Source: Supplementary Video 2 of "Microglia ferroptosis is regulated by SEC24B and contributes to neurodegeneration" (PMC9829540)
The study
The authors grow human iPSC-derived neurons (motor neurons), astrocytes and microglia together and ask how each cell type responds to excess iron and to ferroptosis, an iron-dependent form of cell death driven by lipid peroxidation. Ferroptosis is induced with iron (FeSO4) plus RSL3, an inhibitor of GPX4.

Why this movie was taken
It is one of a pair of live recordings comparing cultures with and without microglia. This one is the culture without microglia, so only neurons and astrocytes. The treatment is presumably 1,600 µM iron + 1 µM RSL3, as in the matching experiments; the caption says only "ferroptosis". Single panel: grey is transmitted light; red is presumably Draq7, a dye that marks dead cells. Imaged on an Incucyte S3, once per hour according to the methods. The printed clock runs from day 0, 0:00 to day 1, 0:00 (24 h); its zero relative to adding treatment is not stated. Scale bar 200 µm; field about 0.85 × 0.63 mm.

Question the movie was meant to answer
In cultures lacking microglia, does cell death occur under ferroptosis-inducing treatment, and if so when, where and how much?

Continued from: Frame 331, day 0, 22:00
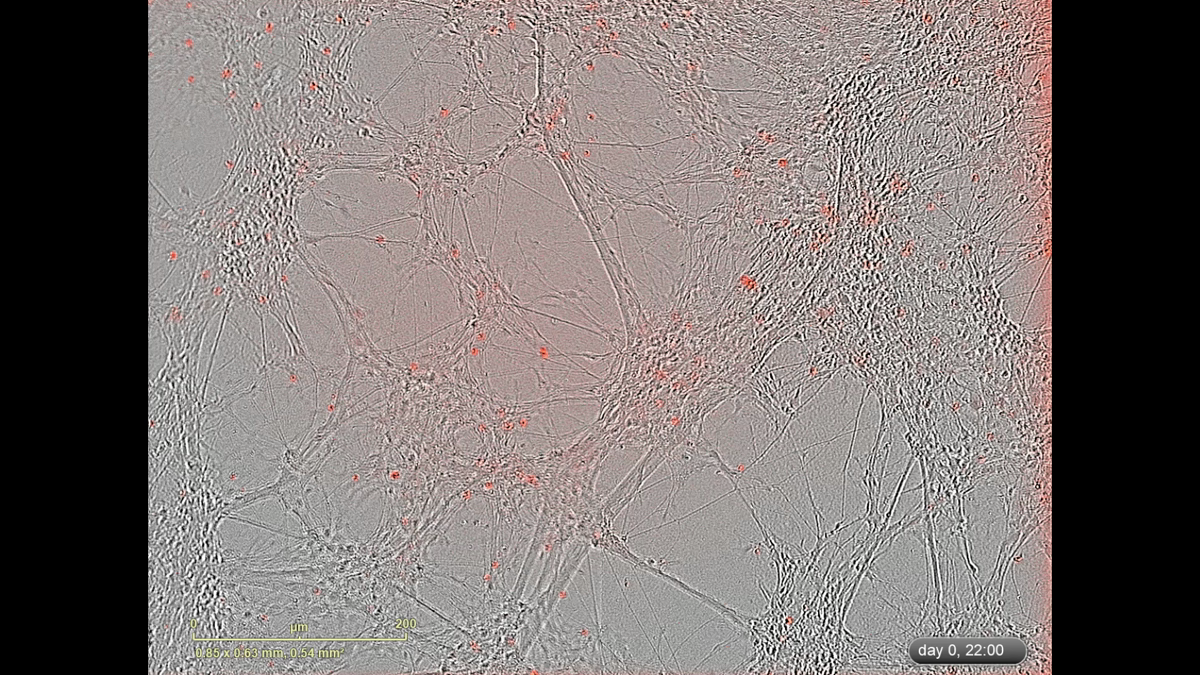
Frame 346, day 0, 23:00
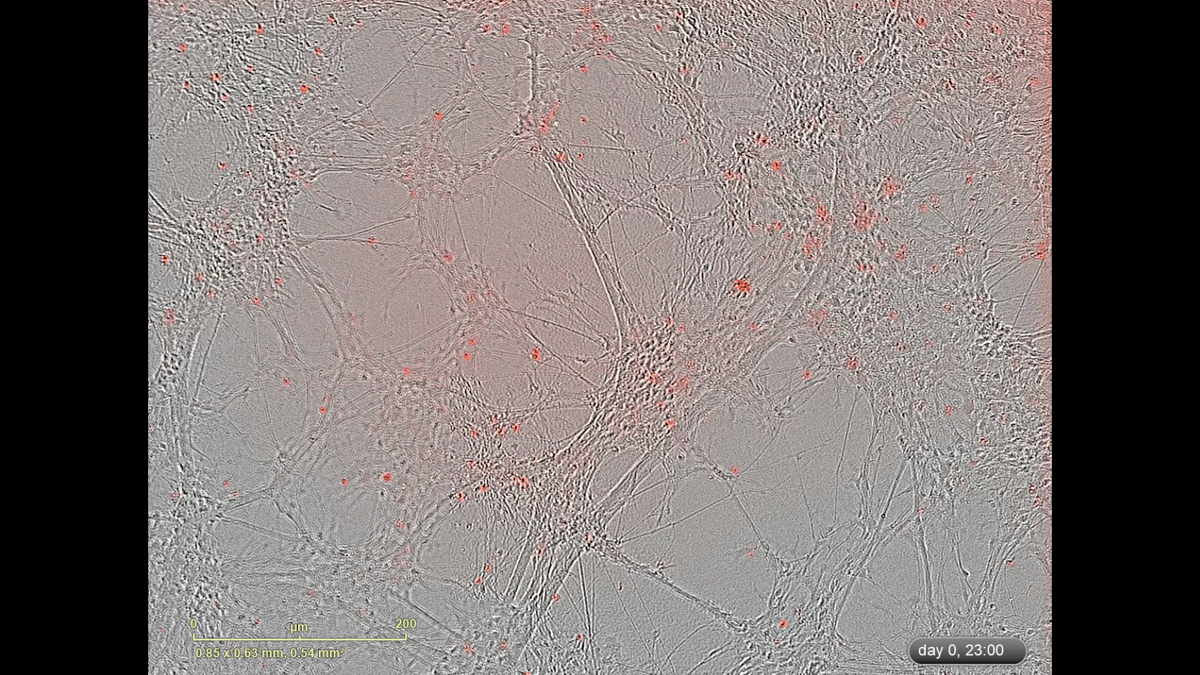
Most neurons and astrocytes are still keeping their membranes closed to Draq7 at twenty-three hours, with no wave of rupture so late in the recording. In the dense tract, the broad clusters, the bright group at its border and the scattered single nuclei keep their arrangement. Many look clearer, including the pale patch above the large gap, but the tract's cell bodies have flattened around them, so dead nuclei being unmasked explains this better than simultaneous leakage. One or two weak positives lower in the tract lack a clear counterpart an hour ago and could be isolated fresh deaths.

The pair of dead cells in the central gap has moved only with the rest of the field, so the slide that carried the first one along its neurite between about 16:00 and 20:00 has stopped. The main bundles and many neurites still span the gaps. If treatment is acting, most cells are probably still holding peroxidation below rupture; untreated cultures would be needed to distinguish that resistance from mild or late exposure.

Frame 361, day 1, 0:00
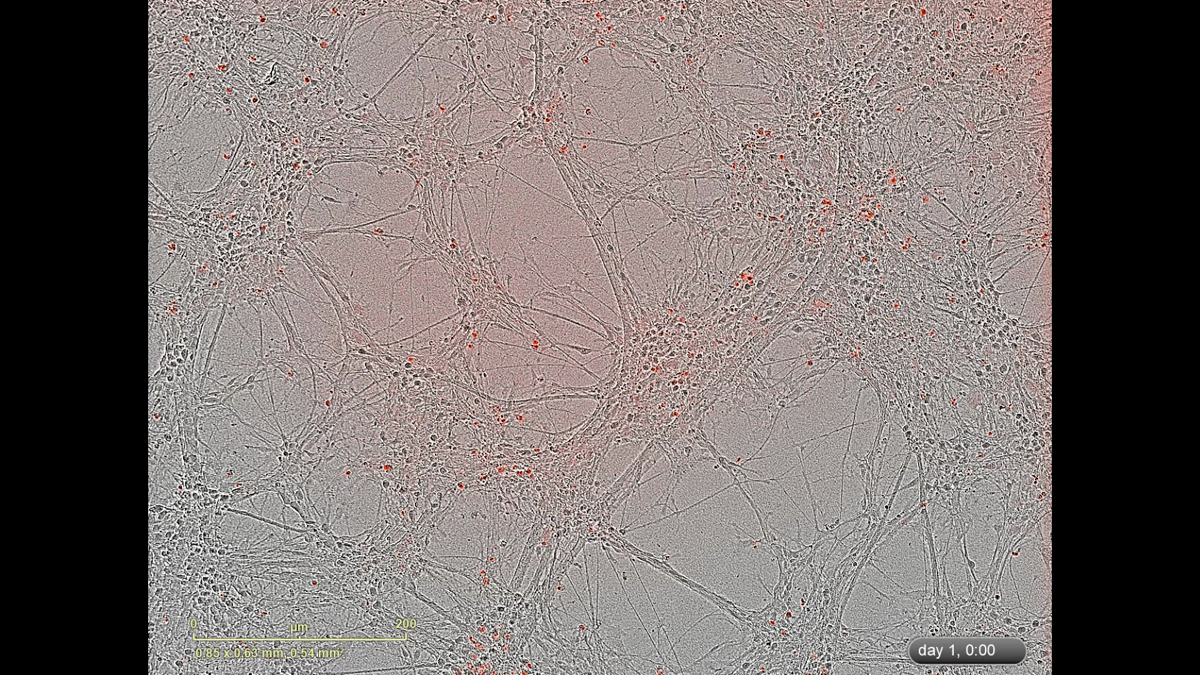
Neurons and astrocytes reach the end of the 24-hour clock with most membranes still closed to Draq7, but the last hour brings the first local burst of death. In a knot of cell bodies at the lower margin, at least five cells that excluded the dye at 23:00, and in the sharp view at 21:00, are now positive beside the two older dead groups there. More positives lie at the very edge, where the field's shift makes counting unsafe. Neighbours dying together suggests shared exposure or damage passed between them.

In the dense tract, the broad patches resolve into compact nuclei in the same arrangement; part of the higher apparent count is sharper focus. Rounded cell bodies reappear, mostly unstained, among taut, continuous neurites. Against the equally sharp views at 11:00 and 13:00, however, the culture holds about 70% more dye-positive nuclei, so death has truly risen.

Most cells have nevertheless survived. If treatment was active throughout, neurons and astrocytes probably kept peroxidation below rupture in most cells even without microglia. That fits the possibility that microglia promote death, but this culture alone cannot test it, and late dosing or sublethal damage remain possible.

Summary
Neurons and astrocytes share a mesh of cell-body tracts, bundles and fine neurites. In other work, GPX4 protects such cells by detoxifying lipid peroxides; the presumed iron and RSL3 would feed peroxidation and block that repair, until membranes fail and Draq7, presumably, stains the DNA. At 0:00 several dozen scattered cells were already dead and the mesh was intact. To about 13:00 only a few more were added. Death then accumulated cell by cell: in equally sharp views, dye-positive nuclei rose from about 100 at 11:00 and 13:00 to 150 at 21:00 and 180 at 24:00. One dead nucleus at the dense tract's border, present from the start, was joined by its neighbours at 14:00–16:00. In the central gap a cell died on its neurite by 13:00, slid about 25 µm along it, and the cell beside it stained by 20:00. A knot of cells at the lower margin died in the last hour. The main bundles survived, while the web in the large gap was drawn into its neighbouring bundle. Repeated culture-wide rounding and coarsening of cell bodies followed focus and image processing.

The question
Yes, cell death occurs without microglia, but it is slow and sparse: roughly 70% more dead nuclei in the second half, scattered through all tracts, with small local groups and no culture-wide wave. Most cells still exclude the dye at 24 h. In the paired recording with microglia, dye uptake starts lower, climbs steeply from about 6–8 h and by 23:00 covers roughly ten times the area seen here. That contrast fits microglia dying themselves, promoting death in others, or both; one field of each cannot separate these. Counts depend on focus and threshold. Nothing here shows that ferroptosis caused the deaths: dosing time is unknown, and untreated and inhibitor-treated cultures are needed.

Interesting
1. Some deaths adjoin older ones: the border group, the central-gap pair and the lower-margin knot. Ferroptosis can spread between cells as waves of reactive oxygen species (PMC11639682), though shared exposure or crowding would also cluster deaths. Confidence is moderate for the clustering, low for spread. Test by tracking nuclei with a lipid-peroxidation probe, with and without ferrostatin-1.

2. Some cells change shape hours before taking up dye. The second central-gap cell rounded and shrank around 14:00 but stained only by 20:00, and a spindle-shaped cell in the large gap collapsed without staining. The dye may therefore undercount damage. Confidence is moderate, from few cells. Test with calcium and membrane reporters.

3. Sparse death is surprising for astrocytes. In primary cortical cells, half-lethal RSL3 was about 0.03 µM for microglia, 0.12 µM for astrocytes and 12 µM for neurons, and mixed cultures resisted better than single ones (PMC9469838). If 1 µM was used, neurons may be protecting these astrocytes, or human astrocytes may be hardier. Confidence is low. Test by labelling each cell type and treating each alone and together.

